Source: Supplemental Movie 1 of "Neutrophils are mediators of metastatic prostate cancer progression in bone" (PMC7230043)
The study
The authors ask how bone marrow neutrophils and prostate cancer cells affect one another, using cell cultures, mouse models of prostate tumours growing in bone, and patient bone samples.

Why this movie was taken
It is a live view of the direct co-culture experiments. Human C42B cells (a bone-metastatic prostate cancer line derived from LNCaP) were plated 24 h earlier; neutrophils freshly isolated from mouse bone marrow were then added at 10 per cancer cell. Imaging is by NanoLive 3D holotomographic microscopy. No fluorescent marker is described; the image is greyscale, with contrast expected to come from refractive index. Single panel; the large elongated cell is taken to be the C42B cell and the smaller round cells the neutrophils (not labelled in the frames). Filmed over one hour; no clock is printed. Faint grid lines are visible, but their spacing is not given.

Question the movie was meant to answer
How do the neutrophils and the cancer cell behave when cultured together, and does the appearance of either change over the hour?

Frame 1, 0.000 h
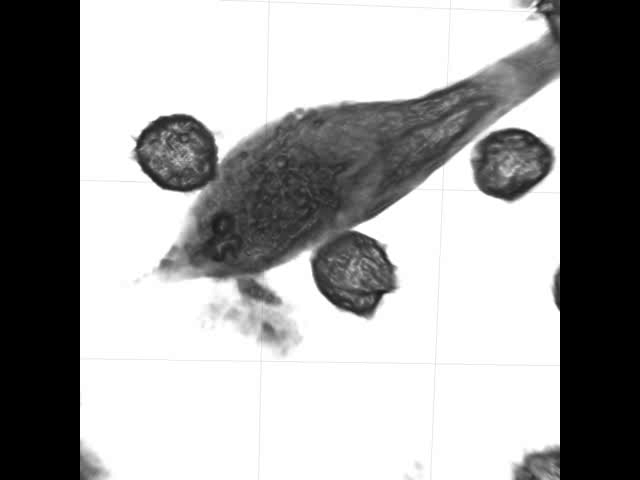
A human C42B prostate cancer cell and freshly isolated mouse marrow neutrophils have been brought together, and so far the cancer cell looks intact and well attached. It is stretched into a spindle, with a broad body, a tapered tip and a long process ending near another cell. Contrast follows refractive index, so it reports dry mass. The coarse region in the body is packed with looping threads, probably mitochondria, which like lipid droplets stand out clearly in such images of living cells (PMC6922317). The paler, dark-rimmed spindle nearer the process may be the nucleus or aligned cytoskeleton, and the dense rings near the tip are probably lipid droplets or vesicles.

Neutrophils normally circulate as round cells, then adhere through integrins, polarise and crawl when stimulated. In other systems they can damage tumour cells at close range with oxidants, granule proteases or membrane-nibbling (trogocytosis), yet they can also support tumours. The experiment asks what contact does here.

The neutrophils are still mostly rounded, with dense rims and short surface projections, and show no clear leading edge. Two lie against or very near the cancer cell's body, one of them with a folded, angular margin that may be early ruffling; a third sits apart beside the process. Touching does not yet show firm adhesion, since they may simply have settled there. Below the tip, outside the cell, lies a wispy bed of thin membrane or debris that already contains one denser body.

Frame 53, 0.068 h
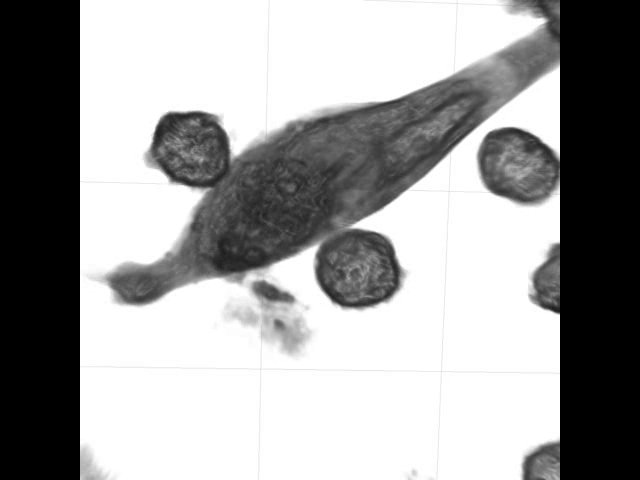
The cancer cell is actively pushing out a new protrusion from its tapered tip, so it is alive and motile with neutrophils at its side. Within about 40 seconds a thin, low-mass lobe appears beyond the tip. Over the next three minutes it gains dry mass, forms a bulb with a fine terminal spike, and its neck widens into the body. Actin-driven extension followed by cytoplasmic inflow probably explains this. The start could also have been a pressure-driven bleb. Nothing here shows that the neutrophils triggered it.

The dense rings behind the tip rearrange into a lobed cluster and then flatten along the cell's edge. Rigid lipid droplets now seem less likely than soft vesicles or vacuoles, though a lobed neutrophil nucleus lying over or under the cell is possible.

The neutrophils extend and retract small points, so the earlier fold was transient ruffling. They remain rounded without sustained polarity. The one nearest the tip stays at the flank as it narrows, suggesting but not proving adhesion.

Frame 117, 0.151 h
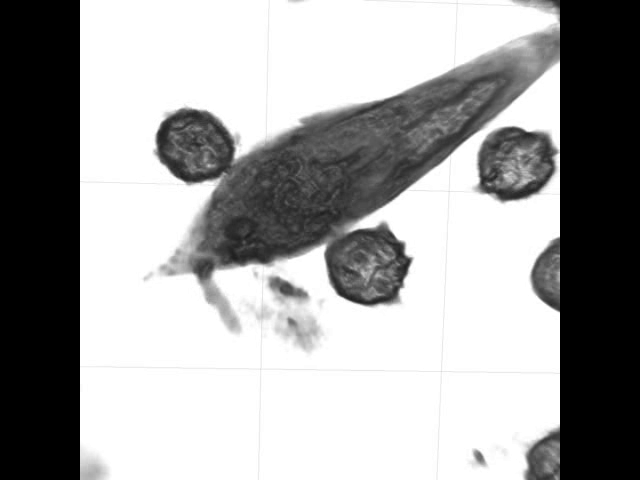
The cancer cell withdraws the protrusion it had just built, so that extension did not become a stable leading edge. Dry mass first condenses into a dark core inside the lobe. The lobe then shortens and swings sideways, and a thin, flexible process shoots out from it, bending and straightening within about a minute. This suggests a poorly anchored, actin-supported protrusion or ruffle, although a bleb remains possible. The old tip thins to a beaded, pointed veil, resembling retraction fibres left where adhesions still hold. The body and its internal outlines shift modestly toward the long process, mostly late, so actomyosin contraction is probably drawing this end in.

The upper neutrophil makes a brief, point-like contact, separates and then returns close to the cancer cell, so its adhesion looks weak. The lower neutrophil repeatedly ruffles on its free side while its cancer-facing side stays smooth. The neutrophil beside the process also begins ruffling without visible contact, so contact is not required. The cancer cell shows no clear sign of damage.

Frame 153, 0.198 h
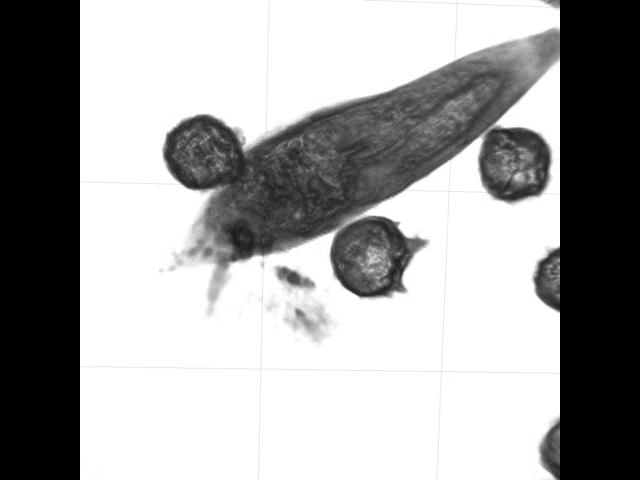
The upper neutrophil now makes a more substantial contact, revising the earlier impression of weak adhesion. It sends a fine point to the cancer cell, which thickens into a short neck over about a minute; its body then rounds up with a broader edge against the cancer cell. Actin-driven probing, adhesion and contraction would fit, probably through integrins, though overlap in projection could exaggerate the contact. No transfer of material is evident.

The cancer cell keeps drawing in its tapered end. Dense cytoplasm recedes, leaving a paler, beaded veil, while the thin process swings, shortens and narrows but persists. The dense ring compacts near the retreating edge, consistent with a deformable vesicle or crowded organelles, but its identity remains open. Since retraction began before this firmer contact, the contact need not be its cause.

The lower neutrophil builds and retracts spikes on its free side, ending with two points; the side facing the cancer cell stays smooth. The neutrophil by the long process also probes, then rounds up almost touching it.

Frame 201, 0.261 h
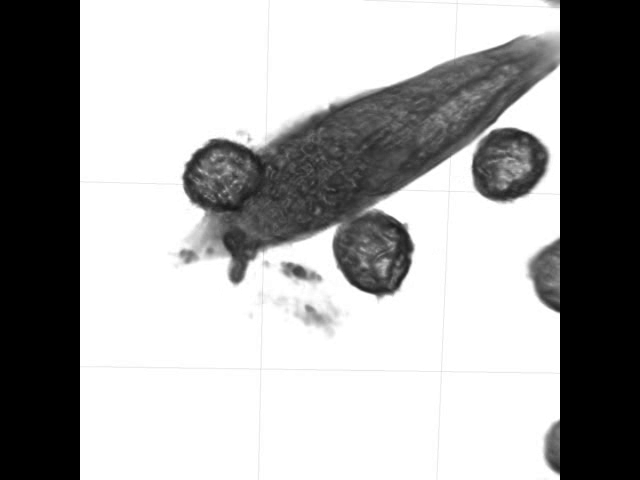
The upper neutrophil shifts across the cancer cell's tapering end while staying in contact, which strengthens the case for adhesion. It first throws thin ruffles around its free side, then stretches toward the contact and rounds up nearer the pale veil, having moved less than one cell diameter in about four minutes. Small fragments remain near its former edge, perhaps shed membrane. Crawling probably contributes, because its path is partly across the cancer cell's retraction; being towed could add to it.

The cancer cell keeps shifting dense contents toward its long process. At the retreating end, the dense ring flattens, appears as two rings, then becomes a lobed mass at the margin. The pale process shortens further, and a dense, stubby finger forms in its place. Compacted cytoplasm and vesicles may be squeezed into it, though blebbing is possible. Overall integrity seems preserved.

The other two neutrophils still probe and round up; the lower one's spikes come and go within about a minute.

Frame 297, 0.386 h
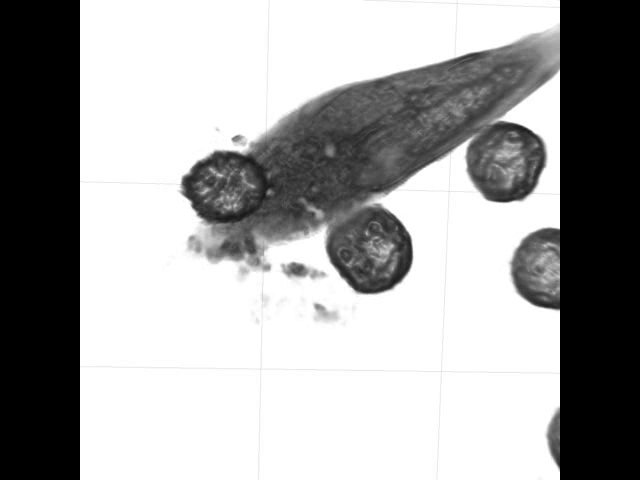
The cancer cell's retracting end is starting to come apart, so my view that its integrity was preserved now holds only for the rest of the cell. Within about a minute the dense finger splits into lumps, which briefly regroup into lobes and end as a loose cluster in the veil. From about 0.32 h pale spots appear in the nearby cytoplasm, and later a pale slit opens near the lower margin, which turns thin and ragged. Vacuolation and local membrane blebbing or shedding could signal early injury, but macropinosomes and thinning during retraction remain possible. The main body stays dense and bounded.

The upper neutrophil holds its contact and grows a scalloped free edge. The lower one makes its longest spike near 0.30 h, then acquires ring-like internal structures and becomes smooth; these may be vacuoles, phagosomes or nuclear lobes, and no uptake of cancer material is seen. The neutrophil by the process probes, rounds up and now abuts the cancer cell. All three neutrophils thus contact or nearly contact it, but cause remains unproven.

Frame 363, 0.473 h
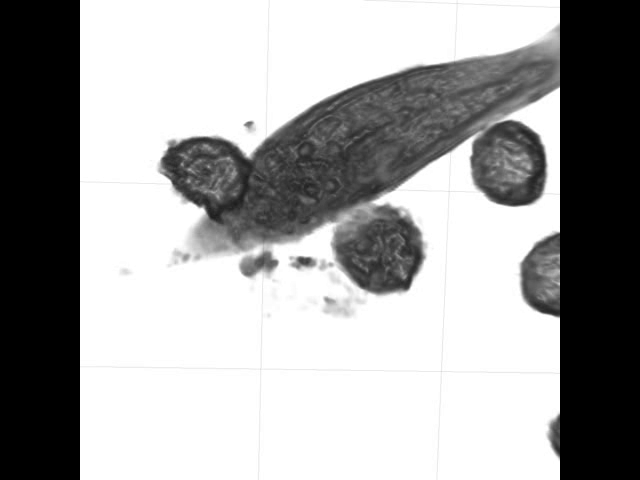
The cancer cell seals or clears its pale slit and leaves part of its tail behind, so my concern about early injury weakens. The slit rounds into a spot by 0.415 h and is gone by 0.430 h, behaving more like a vacuole or macropinosome than a lasting tear. Lumps in the veil round up, move to its margin and by 0.458 h lie just outside it as a small cluster, probably shed blebs or vesicles. The veil then becomes smoother, with a straight, apparently taut edge. Ring-like vesicles become more evident in the nearby cytoplasm, so stress or active membrane traffic remains possible.

The upper neutrophil elongates away from the cancer cell, with a ruffled free end, but keeps contact and finally points a dense foot at the veil. The lower neutrophil changes most. From about 0.43 h its cancer-facing side pales and spreads into a low-mass, uneven cap while denser contents lie opposite, and from about 0.46 h a thin clear slit opens between this cap and the cancer cell. It is therefore enlarging as it loses close contact. A thin pseudopod and early polarisation would fit, although blebbing or neutrophil injury could look similar.

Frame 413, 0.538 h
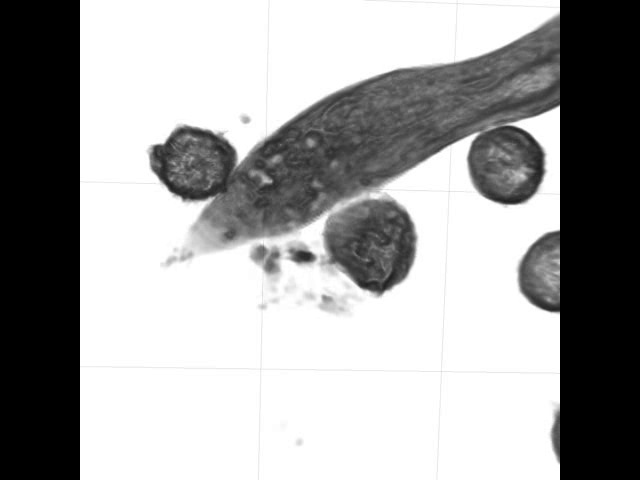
The cancer cell is building up low-mass vacuoles near its retracting end, which revives the concern about stress that eased when the slit closed. A single pale spot shows at 0.483 h, a sharper one at 0.516 h, and by 0.538 h several are present, one irregular as if neighbours had fused. Fluid-filled macropinosomes or swollen endosomes would fit; early injury is possible, but the outline stays continuous. Small dense vesicles enter the pale veil, so cytoplasm still communicates with it. Meanwhile the long process widens and gains a pale central streak, consistent with contents moving or the cell spreading toward that end.

The upper neutrophil withdraws its dense foot by 0.483 h and rounds up, ending with a narrower contact and a small knob on its free side. Its attachment is therefore reversible.

The lower neutrophil makes brief spikes on its free side, then smooths. Its pale cap persists, and its outline is now roughly a quarter larger than before the cap formed, so it is spreading or swelling. A narrow clear slit keeps the cap off the cancer cell. The cap faces the cancer cell, which would fit polarisation, but this is not firm contact and injury is not excluded. Toward the debris its margin tapers, and the old body lying there becomes denser.

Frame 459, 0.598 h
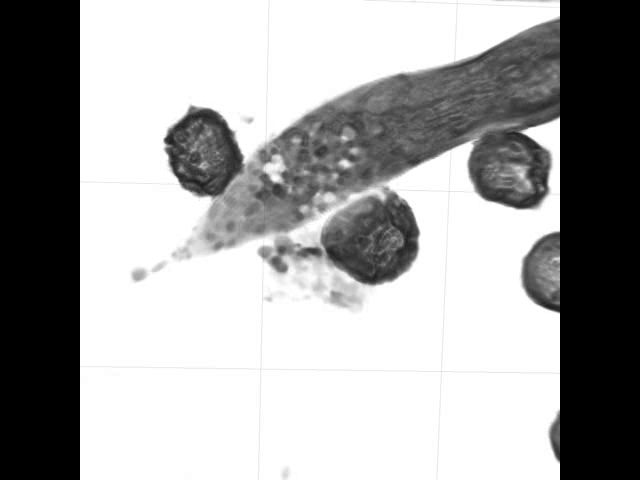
The cancer cell's retracting half now looks injured, which shifts the balance away from ordinary macropinocytosis. From about 0.557 h round, dense bodies stand out in the paling tip. By 0.568 h they have spread into the body, and by 0.598 h they crowd it among larger, clustered low-mass vacuoles. The wavy, threadlike texture there gives way to granules in paler cytoplasm, while streaks persist toward the long process. In HeLa cells whose calcium control fails, the cytoplasm turns granular and mitochondria fragment before the cell lyses (PMC11633230); something similar, with diluted cytosol, probably explains this. The outline remains continuous, so rupture or death is not shown. A beaded thread with a terminal bulb appears beyond the tip by 0.578 h, perhaps a retraction fibre breaking into beads or shed membrane.

The upper neutrophil ruffles, then flattens lengthwise against the cancer cell from 0.587 h. The lower stays across a narrow clear slit, and its pointed margin comes almost into touch with the dense body in the debris by 0.598 h. The neutrophil by the process presses on the streaked half and ruffles mainly on its far side. Neutrophil attack is plausible, but neither cause nor transfer of material is visible.

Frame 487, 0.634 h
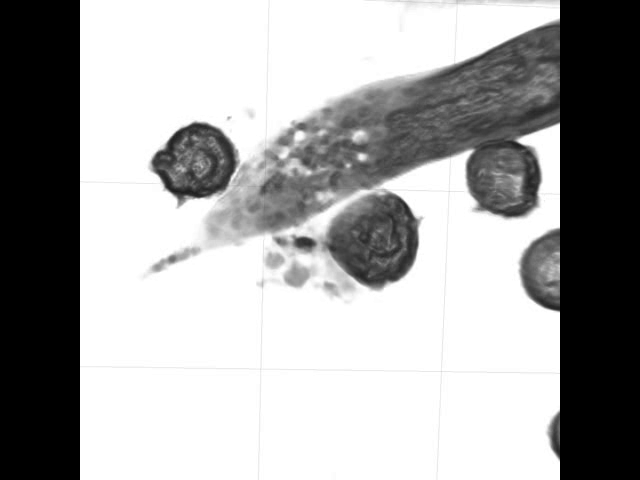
The cancer cell's injury is spreading from the retracting end into the body. Dense round bodies appear progressively along the upper margin toward the long process, and the cytoplasm there pales. By 0.634 h a fairly sharp boundary separates this granular, low-mass region from a darker, streaked remainder. Water entry or leakage of cytosol, with organelle rounding, probably explains the pale side; contraction or condensation could darken the other. The upper edge softens, but no rupture is visible. The vacuole cluster persists until 0.628 h, then breaks into smaller spots, so some vacuoles are still remodelling.

In the debris below the tip, smooth, pale bodies round up and enlarge from 0.616 h, resembling swelling membrane blebs, while the beaded thread becomes more continuous.

The upper neutrophil extends points, then rounds up with a free-side knob and only marginal contact by 0.634 h, so injury advances without its broad attachment. The lower neutrophil ruffles its free side until 0.616 h, then smooths; the slit between it and the cancer cell is at its clearest, so the injury also advances without close contact there. The neutrophil by the process is pressed firmly on the streaked, intact-looking half. Internal rings in the first two may be the ring-shaped nuclei typical of mouse neutrophils.

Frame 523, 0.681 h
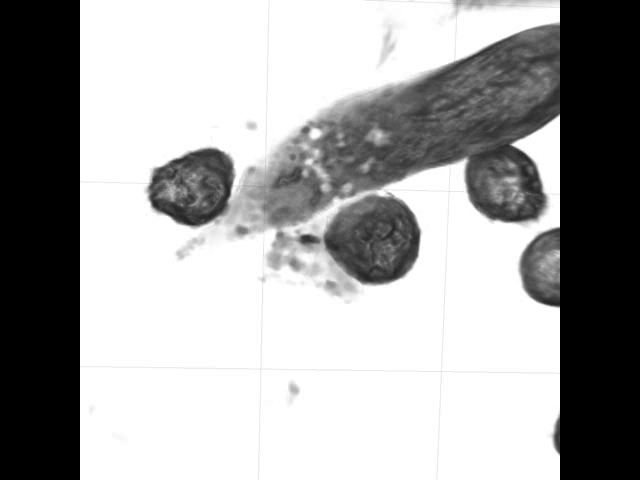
The cancer cell is shutting down its tapered end by withdrawing contents from it, while the adjoining body partly regains density. The tip becomes a thin veil and its thread shortens, fades and beads, as retraction fibres or shed membrane would. Behind it, from about 0.674 h, small low-mass vacuoles line up in an arc around a smooth patch of cytoplasm. The sharp boundary I took as spreading injury blurs as dense, finely textured material reappears on its tip side. Contraction concentrating the cytoplasm, or partial recovery of volume, would fit; steady swelling or leakage would not. The tip still looks damaged, but no rupture is seen.

The upper neutrophil re-engages: it folds in its knob, sends points toward the tip at 0.650 h, then slides along it and elongates by 0.681 h, probably crawling. Because the tip was already thinning, this contact cannot have started the damage.

The pale blebs in the debris lose their smooth outlines from 0.674 h and become granular, probably collapsing. The lower neutrophil stays across its narrow slit from the cancer cell, with a tapered margin pointing at the dense body but a gap still between them, and shows no visible uptake.

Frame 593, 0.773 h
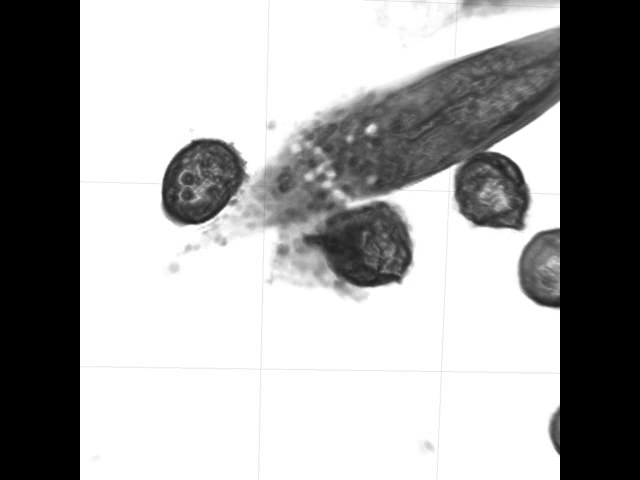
The lower neutrophil now joins a dense body in the debris and begins to draw its own margin around it, the clearest sign yet of attempted uptake. A narrow gap separates them at 0.681 h; a fine bridge forms by about 0.715 h and a dense neck by 0.728 h, which thickens into a stalk by 0.773 h. The body hardly moves, so the neutrophil's edge is advancing over it, as a phagocytic cup would; overlap in projection could look alike. The body has lain among the wisps since 0.000 h, before any visible injury, so it is probably old debris, and its cell of origin is unknown. The neutrophil's probable nuclear lobes sit opposite and its cancer-facing edge turns fuzzy.

The cancer cell shows mixed signs. The middle of the damaged end goes on regaining density to about 0.77 h, yet dense round bodies refill the smooth patch, vacuoles scatter, and from 0.757 h the upper margin turns ragged and beaded, suggesting membrane shedding. The streaked half stays distinct, so injury remains regional.

The upper neutrophil smooths into an oval, with fine points toward the tip, and shifts slightly after it. Two round inclusions become distinct inside, either nuclear lobes or phagosomes.

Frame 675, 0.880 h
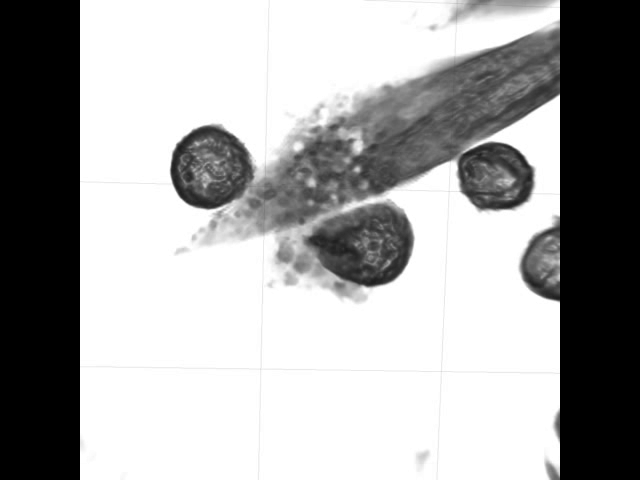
The cancer cell's damage extends farther along its upper side, while a denser, streaked band survives along the lower margin toward the long process. A smooth, pale patch develops beside the boundary from about 0.826 h and persists, and the upper edge frays into beads and low-mass bubbles. Local hydration or cytosol loss with membrane blebbing would fit, although thinning as contents shift could also lower dry mass. Vacuoles and dense bodies still crowd the damaged end. Yet its tip is not dead residue: a tapered veil fills in along the former beaded thread by 0.845 h, so some membrane or cytoplasm probably still moves there.

The lower neutrophil closes over the dense body, becoming teardrop-shaped: by about 0.84 h only a short point projects, and a dark bar lies inside that point. Its cancer-facing side briefly comes close to the cancer cell near 0.84 h, then a slit reopens. Enclosure in a phagosome is possible, but overlap cannot be excluded, and other debris stays outside. Its free side smooths.

The upper neutrophil rounds up beside the tip. Its paired inclusions blur at 0.791 h but rings show again on the same side by 0.80 h and at 0.88 h, which suits nuclear lobes drifting in depth better than passing phagosomes. The neutrophil beside the body keeps ruffling, but its contact loosens from about 0.815 h.

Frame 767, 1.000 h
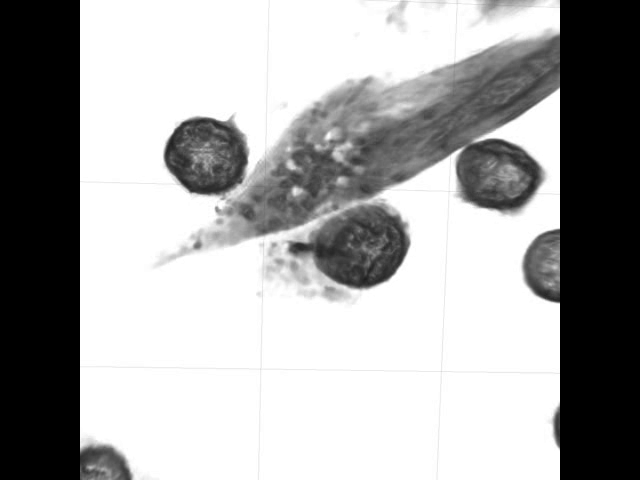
The cancer cell is restoring a continuous edge over its damaged end, so the injury is partly reversible and the cell has not visibly ruptured by one hour. From about 0.940 h the frayed upper margin fills with a pale, finely streaked layer that becomes a smooth bulge by 1.000 h, and the tip extends into a longer point. Respreading membrane and actin, fed by cytoplasm shifting back, would fit; the long process narrows meanwhile, though local swelling could also produce the bulge. Vacuoles persist and cluster into larger, irregular spaces, so stress continues.

The upper neutrophil stretches at 0.920 h, then rounds up and largely separates, leaving small beads at the cancer cell's margin.

The lower neutrophil withdraws from the debris and rounds up, and the dense body it had covered re-emerges from about 0.91 h as a blunt, dark stalk still joined to it at 1.000 h, close to where the body lay before. Uptake was therefore reversed or never completed; the cell may have tried and failed to engulf an anchored particle, or only spread over it. Other debris there becomes sparser and more granular, and a slit still parts this neutrophil from the cancer cell.

Contact and injury coincide here, but without a neutrophil-free control this movie cannot show cause.

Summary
A C42B cancer cell and mouse marrow neutrophils meet, and the cancer cell develops regional injury without visibly rupturing within the hour. At 0.000 h it is a dense, intact spindle. It extends a protrusion by 0.068 h, then withdraws that end (0.07–0.20 h), probably by actomyosin contraction, before firmer neutrophil contact appears. Low-mass vacuoles gather near the retracting end by 0.538 h and peak near 0.60 h. By 0.598–0.681 h the cytoplasm there is pale and its threads have become round granules, as organelle rounding, fluid uptake and cytosol loss could produce, while the streaked half toward the long process stays dense. The middle then partly regains density, but the upper margin frays (about 0.76–0.88 h). It regains a continuous edge and longer tip by 1.000 h, although vacuoles persist.

The neutrophils stay mostly round. The upper one attaches, shifts and releases. The lower touches early, then from about 0.46 h faces the cancer cell across a narrow slit, growing roughly a quarter larger in outline. The third abuts the cancer cell from about 0.33 h, most firmly at 0.60–0.78 h. They probably probe by actin ruffling and adhere through integrins, but no molecule is visible.

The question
The movie answers this partly. The neutrophils touch the cancer cell repeatedly without crawling far or visibly entering it, ruffling and sometimes polarising, and none is seen to burst. The cancer cell changes clearly: its body is dense at 0.000 and 0.198 h, vacuolated at 0.538 h, and granular, paler and partly emptied at its tip by 0.681 h. At 1.000 h it has a longer point and still many vacuoles. This is compatible with neutrophil-induced injury, but death, granule release and transfer of material are not shown. In related work, direct contact with C42B cells raised hydrogen peroxide release by mouse marrow neutrophils, and cancer-cell viability was scored after about 18–24 h (PMC9338904), so one hour may be too short to see the outcome. One cancer cell, filmed without a neutrophil-free control or viability marker, cannot show cause.

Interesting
1. Injury does not follow the tightest contact. Vacuoles and granules arise between the upper neutrophil and the lower one, which is already parted from the cancer cell by a slit, whereas the half under the third neutrophil's firm contact stays streaked (0.538–0.78 h). Contact alone may not suffice; local secretion or a vulnerable retracting end could matter. The pattern is clear, its cause uncertain. Test with degranulation and oxidant reporters, calcium and dextran-uptake imaging, and C42B cells alone.

2. The damaged end regains an edge and tip, suggesting membrane repair or respreading (moderate confidence; swelling is possible). Follow propidium iodide entry, ESCRT-III, actin and survival for several hours.

3. A dense body below the cancer cell can be followed from 0.000 h, so it was not shed during the injury. The lower neutrophil bridges to it by about 0.715 h, covers most of it by 0.84 h and exposes it again by 1.000 h, still joined. This looks like attempted but incomplete phagocytosis of old debris (low to moderate confidence, because overlap in depth could mimic it). Label cancer membrane and neutrophils separately, add a pH-sensitive dye, and block actin.

